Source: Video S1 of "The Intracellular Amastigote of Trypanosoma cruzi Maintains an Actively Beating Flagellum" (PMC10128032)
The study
The authors use live imaging to examine the short flagellum kept by T. cruzi amastigotes, the stage that replicates in the cytoplasm of mammalian host cells, and its relationship in space and time to host mitochondria, which earlier work on fixed cells had found it to contact.

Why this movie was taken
It is the first live view of the labelled flagellum in an infected cell. A Tulahuén strain amastigote expressing SMP1-1-GFP (green, targeted to the flagellum) is inside a normal human neonatal dermal fibroblast. The magenta signal is host mitochondria (COX8-mCherry). The parasite body has no marker of its own. A second green object lies at the upper left edge; the caption does not identify it. Live confocal fluorescence, 48 h after infection, no drug treatment described. Single panel; printed clock 0.0 to 58.9 s, 53 frames, about 1.1 s apart if evenly spaced. Scale bar 2 µm.

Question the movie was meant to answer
How do the position and shape of the amastigote flagellum, and its relation to nearby host mitochondria, compare over about one minute?

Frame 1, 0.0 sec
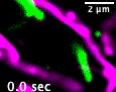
The amastigote is the dividing form of *T. cruzi* and lies free in the fibroblast's cytoplasm, without a vacuole, so its surface and short flagellum can meet host organelles directly. SMP1-1-GFP marks that flagellum. In related trypanosomatids, SMP1 is an acylated protein of the flagellar membrane, so the signal probably outlines the membrane rather than the axoneme. Amastigotes lack the long, propulsive flagellum of the insect and bloodstream forms, and the remnant was long assumed to be inactive. Fixed cells showed it touching host mitochondria, which supply ATP and metabolites and are themselves moved along microtubules. Live imaging asks whether the flagellum holds still, bends or shifts against them.

At the start, the flagellum is a nearly straight rod about 2.5 µm long, fading at the end nearer the middle of a mitochondrion-free space. The unlabelled parasite body probably fills that space, with COX8-mCherry-labelled tubules running around it. The fading end may be the base or may leave the focal plane, so I cannot yet assign base and tip. A dark gap of a few tenths of a micrometre, widening toward the other end, separates the flagellum from the nearest mitochondrion, so no contact is evident in this plane. A second SMP1-1-GFP structure, perhaps another flagellum, abuts the same tubule farther along.

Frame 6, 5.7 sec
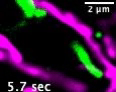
The amastigote flagellum is moving: it bends repeatedly about an end that stays near the parasite space, while its far end swings by roughly a micrometre between successive time points. I would now call the fixed, often dim end the base and the sweeping end the tip. The flagellum alternates between an extended rod and a short, tilted form at 1.1 and 3.4 s, then extends with a curve toward the mitochondrion at 5.7 s. Such rapid shortening and recovery probably reflects bending out of the focal plane, not contraction. Neighbouring mitochondria shift much less, so host organelle movement does not explain it; dynein-driven axonemal bending is plausible but untested. Sampling every 1.1 s is too coarse to give a beat frequency.

The tip now lies about 0.2 µm from the mitochondrion, too close to the resolution limit to establish contact. Faint COX8-mCherry signal beside and overlapping mid-flagellum, already hinted at 0 s, may be a mitochondrion above or below this plane. The second SMP1-1-GFP structure also changes shape, supporting its being flagellar.

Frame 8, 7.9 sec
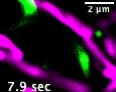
The flagellum has swung back from the mitochondrion: within 1.1 s its tip moves almost 1 µm toward the parasite space, while its base shifts only about 0.3 µm. The tip gap widens from about 0.2 µm to roughly 1 µm, so the earlier approach was brief and shows no sign of a stable tether there. Host mitochondria barely move, and a small SMP1-1-GFP spot beyond the tubule stays put, so neither drift nor host transport explains the swing. The thin tubule is dimmest at 6.8 s, so part of it probably dips out of the plane, and gaps measured to it are least certain here.

The pose is similar at 6.8 and 7.9 s. The flagellum may have paused between bends, or sampling may have caught similar phases of a faster beat. Both ends now fade, suggesting that the shaft tilts through the focal plane and that the base may rock slightly too.

The faint COX8-mCherry signal beside mid-flagellum has largely gone, so any contact above or below this plane remains unresolved. The second SMP1-1-GFP structure loses its side lobe between 5.7 and 6.8 s, again consistent with a moving flagellum.

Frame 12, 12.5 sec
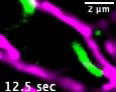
The flagellum keeps beating and now brings its tip up against a host mitochondrion. It reaches straight across the parasite space at 9.1 s, shortens at 10.2 s, then extends again with a kink near its base at 11.3 s. By 12.5 s the tip has swept about 1.2 µm to the mitochondrion, leaving a curved shaft roughly 3 µm long. The base stays near its earlier position and the mitochondria shift much less. These rapid reversals make the pause suggested at 7.9 s less likely.

SMP1-1-GFP and COX8-mCherry overlap slightly at the tip, consistent with contact, though light microscopy cannot show that the membranes touch. At 9.1 s, a faint mitochondrial strand also runs from the larger mitochondrion to the flagellum, then is lost; weak overlap returns mid-shaft at 12.5 s. A thin tubule may be touched or pushed by the flagellum, or may simply cross at another depth.

The second SMP1-1-GFP structure extends along its tubule only at 10.2 s, strengthening the case for another beating flagellum.

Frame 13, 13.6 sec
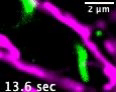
The flagellum swings away again, so its meeting with the mitochondrion at 12.5 s was brief. Within 1.1 s the tip moves about 1.1 µm back toward the parasite space, opening a gap of roughly 1 µm, while the base shifts only about 0.3 µm. The larger mitochondrion keeps its edge and is not visibly drawn after the tip, which argues against a firm tether there. The curved shaft is now nearly straight, with a slight bulge near its base. That fits bending driven within the flagellum, probably by its axoneme.

Proximity has shifted rather than vanished: the basal part of the shaft now lies 0.2 to 0.3 µm from the thin mitochondrial tubule, which itself moved slightly closer. A faint COX8-mCherry strand again joins the larger mitochondrion to mid-shaft, with weak overlap close to where it was at 12.5 s. Its recurrence favours a thin tubule near the focal plane, but attachment and simple crossing remain indistinguishable.

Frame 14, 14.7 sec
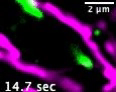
The flagellum beats back toward the mitochondrion, again as a shortened, tilted form. Its tip travels about 1 µm within 1.1 s and stops roughly 0.4 µm short of the tubule, so this swing brings no evident contact. The basal half fades and shifts about 0.3 µm away from the thin tubule, ending the proximity seen there at 13.6 s. Only the distal part, about 1.3 µm long, stays bright and looks broader, which fits a shaft tilting through the focal plane or blurred by movement during the scan, not a loss of length.

The weak COX8-mCherry overlap now lies near the tip instead of mid-shaft, yet it has moved only about 0.2 µm within the cell. The flagellum therefore seems to slide past a nearly stationary thin mitochondrion, which weakens the case for attachment at a fixed point on the shaft.

The second SMP1-1-GFP structure extends about 0.9 µm along its tubule, as at 10.2 s, so it also appears to beat repeatedly.

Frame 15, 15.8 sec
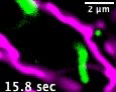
The flagellum straightens and swings away again, recovering its full length within 1.1 s. The distal fragment seen at 14.7 s is now a continuous shaft of about 2.7 µm, which supports tilting through the focal plane over loss of length. Its tip moves about 1.1 µm away from the larger mitochondrion while its base shifts by roughly 0.4 µm, so the base probably rocks with the swing. A gentle bend near the base brings that part back to 0.2 to 0.3 µm from the thin tubule, much as at 13.6 s, so internal bending repeatedly changes which part lies closest. The tip now also nears a blurred, probably out-of-focus mitochondrion on the far side.

The faint COX8-mCherry strand now appears on both sides of the shaft, reaching from the larger mitochondrion toward the opposite one. This favours a thin tubule crossing above or below the flagellum, rather than one ending on it or drawn out by it, though contact where they cross remains possible.

The second SMP1-1-GFP structure loses its extension along the tubule, again consistent with beating.

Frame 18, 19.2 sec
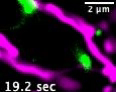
The flagellum holds or returns to nearly the same extended pose at 15.8 and 17.0 s, then bends into the short, tilted form and is still tilted at 19.2 s. The paired poses could mean an intermittent beat with real pauses, which I had judged less likely, or a faster beat sampled at similar phases. At 19.2 s only about 1.2 µm is bright, with a dim basal haze, fitting further tilt out of the focal plane. The tip has moved about 1 µm, and the bright part lies roughly 0.3 µm from the thin tubule, without evident contact. The faint COX8-mCherry strand stays in place as the flagellum moves, and their overlap shifts to the tip, again favouring a crossing tubule.

The larger mitochondrion is meanwhile remodelled: its lower arm narrows to a neck by 17.0 to 18.1 s, and a dark gap separates the two pieces at 19.2 s. The mitochondrion may have divided there, or the neck may have dropped out of the plane. The gap lies nearly 2 µm from the flagellar tip, so host dynamics explain it better than a flagellar pull.

The second SMP1-1-GFP structure still carries the faint line seen at its edge since the start. It keeps its place while the lobe comes and goes, so it is probably the weakly labelled surface of a parasite body, not a moving flagellum.

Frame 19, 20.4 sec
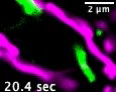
The flagellum swings back into the focal plane and regains its extended form within 1.1 s: the 1.2 µm bright fragment is again a continuous shaft of about 2.7 µm. Its tip travels roughly 0.85 µm, while its base reappears where the dim haze lay at 19.2 s. This is another recovery of full length about a nearly fixed base, as expected if bending, probably axonemal, only tilts the shaft out of view. A shallow bend sits near mid-shaft.

The basal half now lies about 0.3 µm from the thin mitochondrial tubule, a gap similar to before but formed by a different part of the shaft. The tip ends roughly 0.7 µm from the larger mitochondrion, whose small bulge persists without visibly following it. Weak COX8-mCherry overlap returns to mid-shaft, again near its earlier place in the cell, which fits a crossing tubule.

The second SMP1-1-GFP structure regains a short lobe toward its mitochondrion, consistent with continued beating.

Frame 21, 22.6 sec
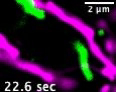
The flagellum enters a quieter stretch: it stays extended for three successive time points, about 2.2 s. Its tip moves only 0.2 to 0.3 µm in total, against roughly 1 µm per step in earlier swings. The shaft still bends, straightening slightly at 21.5 s and then bowing its basal half toward the thin mitochondrial tubule by 22.6 s. Three similar poses in a row favour an intermittent beat with real pauses more than the earlier pairs did, though a fast beat sampled at matching phases remains possible.

The bowed part lies about 0.2 µm from the tubule, without resolvable contact. The faint COX8-mCherry strand is again visible on both sides of the shaft, and the larger mitochondrion's bulge now points toward it. Growth of a thin mitochondrial branch there could explain both, with no flagellar pull required.

The second SMP1-1-GFP structure extends along its tubule by 21.5 s and holds there, while this flagellum stays nearly still, so the two seem to move independently.

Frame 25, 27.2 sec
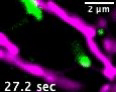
The flagellum leaves its quiet stretch by bending, then swings out of the focal plane. It stays extended at about 2.3 to 2.6 µm through 26.0 s, but it does not hold one pose: its tip moves about 0.6 µm away from the larger mitochondrion by 24.9 s, then about 0.5 µm back within 1.1 s. Meanwhile its basal half bows to within 0.1 to 0.2 µm of the thin tubule and straightens again by 26.0 s. Only the 2 s up to 22.6 s therefore look like a pause. The opposed bending of base and tip fits force generated along the shaft, probably by the axoneme. By 27.2 s the bright part has shortened to about 0.9 µm with a dim basal haze, as before.

The tubule is not visibly pulled as the gap reopens to 0.4 to 0.5 µm, so the close approach shows no lasting tether. The faint COX8-mCherry overlap again ends up at the tip while staying nearly fixed in the cell, favouring a crossing mitochondrion. The second SMP1-1-GFP structure withdraws its lobe by 24.9 s, then extends it at a new angle by 27.2 s, consistent with independent beating.

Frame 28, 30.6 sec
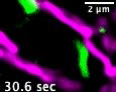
The flagellum resumes rapid beating, then brings its basal half against the thin host mitochondrial tubule. It alternates between the full-length and short, tilted forms at every time point from 27.2 to 30.6 s, its visible tip moving roughly 0.7 to 1 µm each time. This renewed activity after the quiet stretch supports an intermittent beat, although the strict alternation may partly reflect sampling.

At 30.6 s the shaft is about 2.5 µm long and S-shaped, with no resolvable gap where its basal bow meets the tubule. The flagellum closes most of the distance by bowing outward; the upper part of the tubule shifts only about 0.1 µm toward it. The tubule had already taken nearly the same position at 28.3 s, when the shaft lay 0.2 to 0.3 µm away, so this shift looks like ordinary host movement and needs no flagellar pull. Contact remains possible but unproven.

The faint COX8-mCherry strand is lost by 30.6 s, probably leaving focus. The second SMP1-1-GFP structure holds its lobe through 29.4 s, then withdraws it.

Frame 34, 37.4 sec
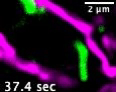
The flagellum repeats its close approach to the thin mitochondrial tubule, again without a lasting hold. The bow resting against the tubule at 30.6 s pulls back to about 0.2 µm by 31.7 s. A curved shaft meets the tubule again at 36.2 s with no resolvable gap, and by 37.4 s a narrow gap has reopened. The tubule keeps nearly the same course throughout, which weakens the case that flagellar pulling caused its earlier shift. Beating beside a stationary mitochondrion, with brief touches at most, fits better.

Between these approaches, the flagellum is in the short form at both 34.0 and 35.1 s, with only about 0.8 µm bright and both ends dim. The middle probably stays in focus while the ends tilt out of it. Full length then returns about a nearly fixed base. Two similar tilted poses could reflect a pause there or sampling of a faster beat, so the strict alternation was not sustained.

The second SMP1-1-GFP structure extends its lobe at 32.8 and 34.0 s, then withdraws it, still out of step with this flagellum.

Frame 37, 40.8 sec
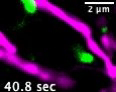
The flagellum pauses again beside the thin mitochondrial tubule, then resumes its out-of-plane swing. From 37.4 to 39.6 s it stays about 2.7 µm long, its tip drifting only about 0.1 µm, while its basal bow lies within 0.1 to 0.2 µm of the tubule. This second multi-point hold strengthens the case for an intermittent beat, and also shows that proximity can outlast one sample. By 40.8 s only about 0.9 µm stays bright, with a dim basal haze, and a gap of about 0.25 µm has opened, so any contact was again temporary.

With the distal shaft gone, the faint COX8-mCherry strand runs unbroken across the place it occupied. This is the clearest evidence yet for a separate crossing tubule. The main tubule straightens slightly as the flagellum leaves; release from contact or host dynamics could explain that.

The second SMP1-1-GFP structure extends its lobe at 38.5 and 39.6 s, then withdraws it. Both structures change together here, so independence is likely but not proven.

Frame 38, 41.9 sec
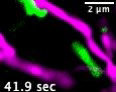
The flagellum swings back into the focal plane and regains full length about its base: the 0.9 µm bright fragment of 40.8 s becomes a nearly straight shaft of about 2.7 µm within 1.1 s. Its visible tip moves about 1.1 µm, while its base reappears at the former basal haze. This repeated recovery again favours bending that tilts the shaft out of view, probably driven by the axoneme.

The straight shaft leaves about 0.2 to 0.3 µm to the thin mitochondrial tubule, without the closer basal bow seen at 37.4 to 39.6 s, so returning to full length does not by itself restore the close approach. The faint COX8-mCherry strand stays in place and passes on both sides of the distal shaft, causing the overlap near the tip; this supports a crossing tubule, though contact at the crossing is unresolved.

The second SMP1-1-GFP structure extends its lobe again. The two structures have now changed together twice in a row, which weakens the case for independence, although they were out of step earlier, as at 34.0 s.

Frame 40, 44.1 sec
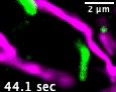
The flagellum completes another out-of-plane swing and returns with a sharp bend near its base. At 43.0 s only about 1 µm stays bright, with a dim basal haze. By 44.1 s a shaft of about 2.8 µm is back, its base still near its earlier place. The shaft now turns by about 40° in its basal third, sending the tip roughly 1.1 µm away from its 41.9 s position, toward the blurred mitochondrion on the far side, where a gap of about 0.6 to 0.8 µm remains. Such a local bend is hard to explain by rigid pivoting and fits active axonemal bending.

The outside of the bend lies within about 0.1 µm of the thin mitochondrial tubule, too close to resolve contact. The tubule keeps nearly the same course, so nothing suggests pulling. The faint COX8-mCherry strand dims but stays in place rather than following the shaft.

The second SMP1-1-GFP structure keeps its lobe at 43.0 s, then withdraws it by 44.1 s. The two are out of step again, which restores the case for independent beating.

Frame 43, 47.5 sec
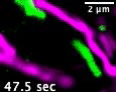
The flagellum swings out of the focal plane once more, then returns lying almost alongside the thin mitochondrial tubule. Only about 1 µm stays bright at 45.3 s. At 46.4 s its middle is sharp while both base and tip fade, as expected of a shaft arching through the plane, which supports tilting over contraction. By 47.5 s the whole shaft, about 2.8 µm, is bright. The sharp basal bend of 44.1 s has relaxed into a gentle bow, and the tip has moved about 1.1 µm from the far-side mitochondrion toward the near one.

The bow shows no resolvable gap from the tubule at 46.4 s and roughly 0.1 to 0.2 µm at 47.5 s; the tip lies about 0.3 µm away. The tubule's lower part has shifted slightly toward the flagellum, but host dynamics could explain this without contact or pulling.

The second SMP1-1-GFP structure keeps its lobe withdrawn until 46.4 s, then extends it by 47.5 s, so its timing again matches only partly.

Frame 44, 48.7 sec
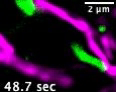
The flagellum reverses its bend and brings its tip onto the host mitochondrion. The bow toward the thin tubule at 47.5 s becomes a bend the other way, opening about 0.3 µm beside the basal half, while the tip swings roughly 0.7 µm to where the tubule joins the larger mitochondrion. The base shifts only about 0.3 µm and the shaft stays about 2.8 µm long. Reversed curvature within 1.1 s fits bends produced to both sides, probably by the axoneme, rather than a rigid shaft pivoting.

SMP1-1-GFP and COX8-mCherry overlap over the last 0.3 to 0.4 µm of the tip, the clearest tip overlap since 12.5 s. Contact is likely, but the tip could also be crossing just above or below the mitochondrion. The tubule keeps nearly the same course, so neither a push nor a pull is evident.

The second SMP1-1-GFP structure withdraws its lobe, consistent with continued beating.

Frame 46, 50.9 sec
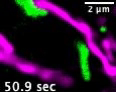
The flagellum leaves the mitochondrion at once and reverses its bend again, so the tip overlap at 48.7 s was brief. By 49.8 s its tip has swung about 1.5 µm away, while its base shifts only 0.3 to 0.4 µm. A local bend near the base places the basal shaft beside the thin tubule. The larger mitochondrion is not drawn after the tip, which argues against a firm tether even if they touched.

From 49.8 to 50.9 s the flagellum slows: the basal bend partly straightens, and the tip drifts back only about 0.2 µm, remaining roughly 1 µm from the larger mitochondrion. The basal part stays within about 0.1 µm of the tubule, where contact is unresolvable. The flagellum thus exchanges tip proximity for basal proximity, as expected from bending beside a mitochondrion that moves little.

The second SMP1-1-GFP structure extends its lobe only at 50.9 s, when this flagellum is nearly still, again favouring independent beating.

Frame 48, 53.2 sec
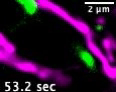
The flagellum swings out of the focal plane again, but it keeps moving while tilted. At 52.1 s only about 1 µm in the middle stays bright while base and tip fade. By 53.2 s the bright part is still about as long, but it has turned by roughly 25° to lie almost parallel to the thin mitochondrial tubule. Two short forms in a row are therefore not a pause, and a shaft changing direction as it tilts fits three-dimensional bending, probably axonemal, better than contraction.

The shaft lay about 0.2 µm from the tubule at 52.1 s. The basal gap then stays near 0.2 µm and the tip comes within about 0.3 to 0.4 µm, while the tubule keeps its course, so this proximity again leaves no sign of a tether. A very faint COX8-mCherry strand reappears only on the far side, without following the flagellum.

The second SMP1-1-GFP structure keeps its lobe at 52.1 s, then withdraws it. The small SMP1-1-GFP spot shifts about 0.3 µm and is dimmer than at 50.9 s, so it is not permanently fixed; its identity remains unknown.

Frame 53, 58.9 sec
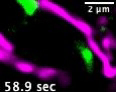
The flagellum makes one more fast swing, then ends the minute in what looks like a slow tilt beside the thin mitochondrial tubule. At 54.3 s it is back at about 2.8 µm, bowed away from the tubule, with its tip overlapping the larger mitochondrion, less than at 48.7 s. Within 1.1 s the tip leaves by about 1.2 µm while the base shifts only about 0.2 µm. From 55.5 to 57.7 s the direction changes little but the distal shaft steadily dims, and by 58.9 s only about 0.8 µm stays bright. The tilt seems to take seconds, unless faster bends fell between samples.

The basal shaft comes within about 0.1 µm of the tubule at 56.6 s and meets it at 57.7 s, as the tubule leans in by 0.1 to 0.2 µm; both then separate. Brief contact is plausible, but a pull is unproven.

The second SMP1-1-GFP structure extends its lobe at 57.7 s, during this quiet phase, favouring independent beating. The small SMP1-1-GFP spot nearly vanishes at 54.3 to 55.5 s and partly returns by 57.7 s, so it probably left the focal plane and came back. Over the minute, the flagellum bends about a nearly fixed base, probably with pauses, repeatedly approaching mitochondria without a visible lasting tether.

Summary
The *T. cruzi* amastigote lives free in the fibroblast cytoplasm, so its short flagellum can reach host mitochondria directly. SMP1-1-GFP shows that flagellum bending actively around a base that stays within a few tenths of a micrometre, while its tip often swings about 1 µm or more in 1.1 s. It alternates between an extended form of about 2.5 to 3 µm and a short, bright fragment (14.7, 27.2, 43.0, 58.9 s). Full length returns repeatedly, so the shaft probably tilts out of focus rather than contracts. Kinks and reversed curvature (44.1, 47.5 to 48.7 s) fit bending by the axoneme. This movie does not test that, but ultrastructure shows a 9+2 axoneme with dynein arms in amastigotes [PMC10470501]. Quieter spells at 20.4 to 22.6 and 37.4 to 39.6 s, and a slow dimming from 55.5 s, suggest intermittent beating.

COX8-mCherry-labelled mitochondria move less and more slowly, though the larger one loses its lower arm across a dark gap between 18.1 and 19.2 s, by division or loss of focus, nearly 2 µm from the flagellar tip. The tip meets or overlaps a mitochondrion at 12.5, 48.7 and 54.3 s, and the basal shaft comes alongside the thin tubule at 30.6, 36.2, 46.4 and 56.6 to 57.7 s. Each approach ends within seconds.

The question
The movie answers clearly for position and shape: the flagellum changes both repeatedly about a nearly fixed base. The extended shaft at 0.0 s, tilted forms at 14.7 and 27.2 s, sharp bend at 44.1 s and tilt at 58.9 s show this.

For its relation to mitochondria, the answer is partial. Proximity changes from a gap of about 1 µm (13.6 s) to overlap (48.7, 54.3 s), without a visible lasting tether. A single optical plane cannot prove contact or exclude it above or below, and sampling every 1.1 s gives no beat frequency. One fully visible flagellum, with no immobile control, cannot establish how general this is.

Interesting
1. The flagellum seems to pause between bouts of bending, perhaps because its energy supply or calcium signalling varies. The study's faster recordings of other amastigotes show still spells of about 5 to 10 s in three cells, but almost continual beating in a fourth. In those three, only about half of the matching poses taken 1.1 s apart, three in a row, were truly still. I am confident that it bends, moderately confident that it pauses, and unsure of the cause. Imaging this cell at 50 to 100 frames per second, with dynein-deficient parasites as a control, would test this.

2. A faint COX8-mCherry strand crosses the flagellum's sweep and stays nearly in place when the shaft moves away (15.8, 40.8 s). It is probably a thin mitochondrial tubule at another depth, where brief touches could occur unseen. My confidence in a crossing is moderate; in contact, low. Fast volumetric imaging or correlative electron tomography could resolve it.

3. A small SMP1-1-GFP spot beyond the mitochondrial tubule drifts about 0.5 µm, nearly vanishes at 54.3 to 55.5 s and partly returns by 58.9 s, as if leaving the focal plane. It could be membrane shed from a flagellum, or part of another parasite's flagellum seen in section. Confidence in shedding is low. Z-stacks with a parasite surface marker, followed over time, would distinguish these.

